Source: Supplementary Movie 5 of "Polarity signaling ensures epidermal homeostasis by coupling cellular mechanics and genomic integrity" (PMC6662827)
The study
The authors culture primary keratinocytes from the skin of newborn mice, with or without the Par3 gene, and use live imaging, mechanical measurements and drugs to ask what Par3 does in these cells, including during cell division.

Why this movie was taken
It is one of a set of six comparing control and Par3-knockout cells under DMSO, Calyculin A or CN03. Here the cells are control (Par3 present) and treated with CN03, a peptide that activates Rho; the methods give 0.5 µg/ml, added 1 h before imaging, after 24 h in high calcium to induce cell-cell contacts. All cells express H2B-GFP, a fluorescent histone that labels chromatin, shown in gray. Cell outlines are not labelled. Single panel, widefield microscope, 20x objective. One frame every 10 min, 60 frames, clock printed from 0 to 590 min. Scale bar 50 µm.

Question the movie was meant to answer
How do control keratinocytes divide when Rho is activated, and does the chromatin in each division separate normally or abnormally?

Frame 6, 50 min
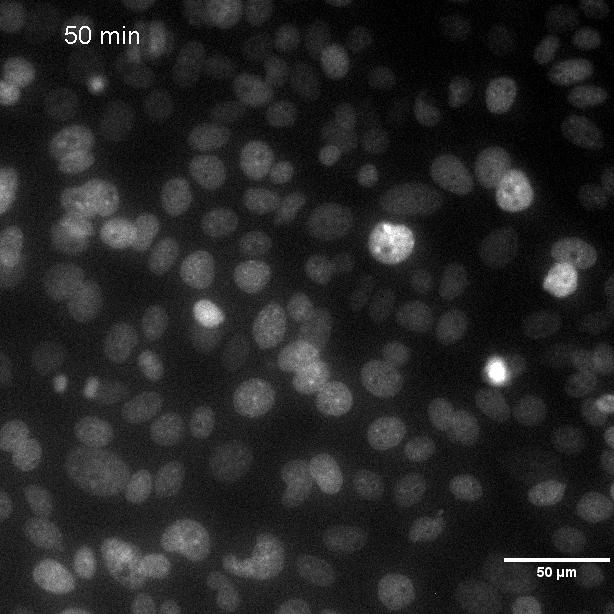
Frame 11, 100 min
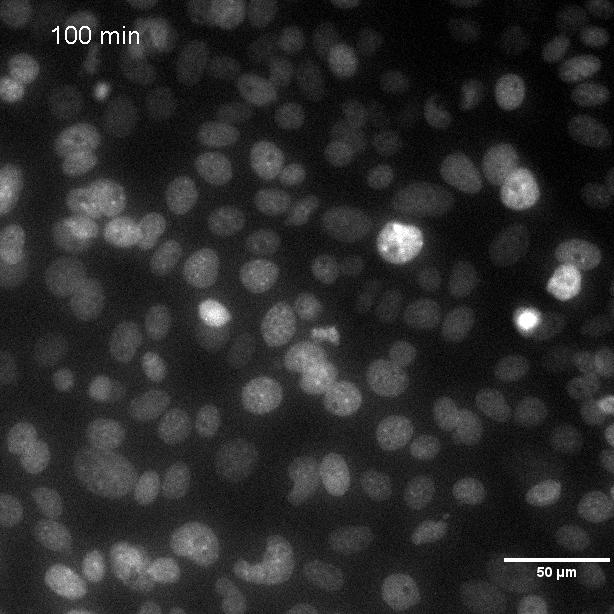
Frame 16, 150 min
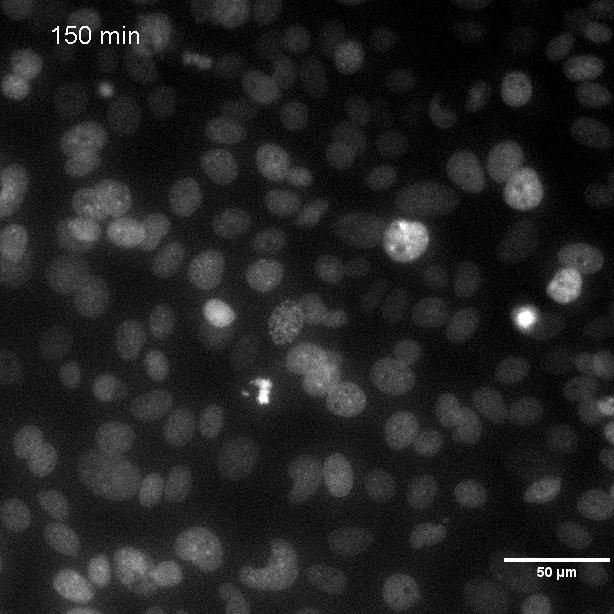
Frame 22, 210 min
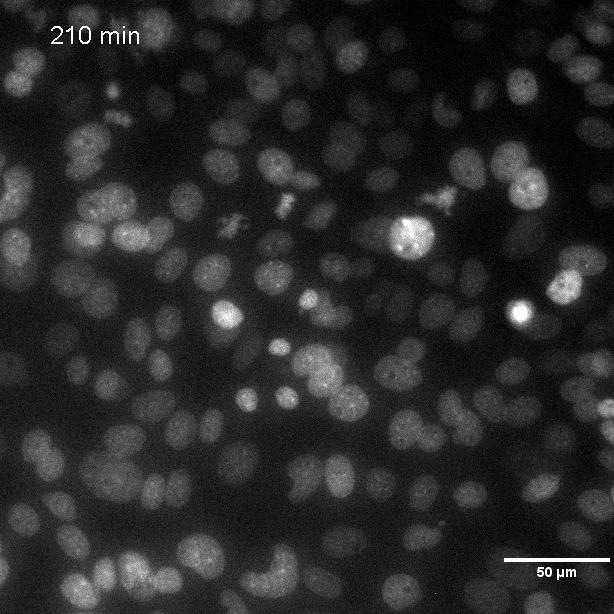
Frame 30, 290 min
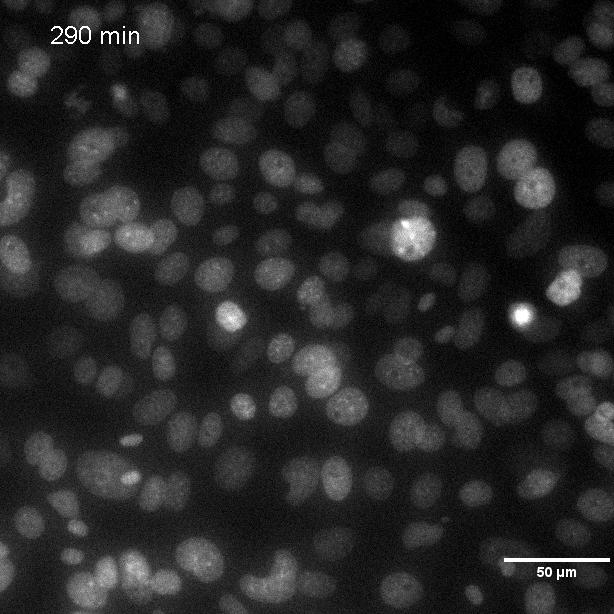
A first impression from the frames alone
One very large control cell makes a three-armed plate and splits its chromatin three ways. Seen: a broad dim nucleus condenses at 200 min, forms a branched mass at 210 and a three-armed plate at 220, and has three separate sets by 230 min. The sets look unequal. It is the only clear failure of two-way segregation in this field and it happens with Par3 present under CN03. Known: cells with extra centrosomes, often tetraploid, can form multipolar spindles, and constitutively active RhoA raised multipolar mitosis in tetraploid mouse fibroblasts (PMC3208627, cited in the notes). Inference: the cell was probably polyploid before mitosis, and active Rho may have hindered centrosome clustering. It reached anaphase about as fast as its neighbours, so it showed no obvious long checkpoint delay.

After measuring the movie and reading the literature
One large skin cell divides three ways
In a sheet of normal mouse skin cells given a Rho-activating peptide, one of 19 scored divisions split its chromosomes into three unequal groups, a division error that the authors already score and that also appears in their mutant cells without the peptide.

The observation holds, as one event among 19 scored divisions in this field. Just above a very bright nucleus, a large dim nucleus is intact at 190 min, condenses at 200 min, forms a three-armed plate at 220 min and has three chromatin sets at 230 min. Three nuclei persist to the end. The sets share the H2B-GFP roughly 34 : 25 : 41%, the last being less certain because it touches the bright neighbour. Together they hold about 90% of the mother's signal, against 77-84% for three bipolar divisions measured more simply, so a hidden fourth set is unlikely. Condensation to anaphase took 30 min, like its neighbours.

The cause is untested. No movie shows centrosomes, spindle or DNA content. The nucleus covered about 380-410 µm² against a bipolar median of 231, which suggests polyploidy. Against that, another large nucleus here divided two ways, the knockout three-way mothers were not cleanly larger than their neighbours, and total H2B-GFP was not clearly doubled.

A role for CN03 is not supported. Across six movies I found five three-way divisions. Four were in Par3-knockout cells without CN03: three of about 17 in DMSO and one of about 22 in Calyculin A. One of these looks binucleate, its two adjoining nuclei condensing into one Y plate. Knockout cells with CN03 showed 0 of about 14. Pooled, it is 1 of 33 with CN03 and 4 of 85 without (p = 1.0). One figure leans the other way: among controls, the only case is in CN03 (1 of 19 against 0 of 46), but that is p = 0.29. One field per condition and unblinded counts cannot exclude a modest effect.

The paper already contains this kind of event. Methods score tripolar divisions, Fig. 2a pictures one and Fig. 2b shows about 28% aberrant divisions in controls, Supplementary Fig. 7 appears to show fixed knockout examples, and Fig. 6g plots a nonzero control score in CN03 that does not differ from untreated controls. The text names a Par3-independent baseline inaccuracy. It gives no separate tripolar rate by treatment and no nuclear size. Elsewhere, active RhoA raising multipolar division in tetraploid mouse fibroblasts is the real precedent for the first reader's idea, and three-way division of genome-doubled or binucleate cells is well documented.

Conclusion: a real, well-imaged, ordinary event of a class the authors already scored.

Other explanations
1. CN03/active Rho impaired centrosome clustering (first reader): about 10%. For: the only control three-way division is in CN03 (1/19 vs 0/46 in controls without it); active RhoA raised multipolar mitosis from 15% to 35% in tetraploid 3T3 cells (PMC3208627). Against: that control difference is p = 0.29; pooled 1/33 with CN03 vs 4/85 without, p = 1.0; Fig. 6g shows no rise with CN03 in controls. The deciding test, three-way rate per polyploid mitosis with and without CN03, cannot be run here.
2. Extra poles in a cell of ordinary ploidy (centriole or pole splitting): about 12%. For: no DNA measure; H2B total not clearly doubled. Against: nuclear area.
3. A fourth set hidden by the bright nucleus (four-way division): about 2%. Against: three-armed plate; 90% of signal recovered in three sets; no fourth nucleus emerges.
4. Overlap of two dividing cells: about 1%. Against: one nucleus, one connected Y plate.

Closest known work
Nearest: PMC6662827 (source, opened): same cells and assay; tripolar division named, pictured and scored in a pooled class. Left over: only a description of this one cell (large nucleus, shares about 34:25:41), which is not a new phenomenon.
PMC3208627 (opened): tetraploid mouse cells dividing three ways; active RhoA 15% to 35%; RhoA/ROCK inhibition lowers it in p53-null MEFs. Differs: fibroblasts, induced tetraploidy, constitutively active RhoA.
PMC11287020 (opened): after genome doubling, two-way division ranges from about 10% to 80% between lines. Differs: human lines, kinesins.
PMC5355243 (opened): binucleated human bronchial epithelial cell divides three ways into daughters with unequal chromosome counts. Differs: cell type, asbestos.
PMC6721694 (not opened, abstract only): polyploidy as a route to multipolar division after heat.

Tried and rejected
Global nuclear segmentation split the target; replaced by seeded contours checked by eye, some still flawed.
First mitosis finder was swamped by drift and movement; a drift-corrected one was used, with debris removed by eye. It may miss divisions at edges and at movie ends, so denominators are approximate.
H2B-GFP as ploidy: rejected, expression varies widely.
A step in the bright nucleus's signal as a test for a hidden fourth set: too noisy.
Binucleate daughter: two daughters lie side by side from about frame 42, but without outlines this cannot be told from crowding; the automatic track of the upper daughter drifts off late and was discarded.
Counts by one unblinded observer, one field per condition; groupings for the Fisher tests were chosen after seeing the movies.

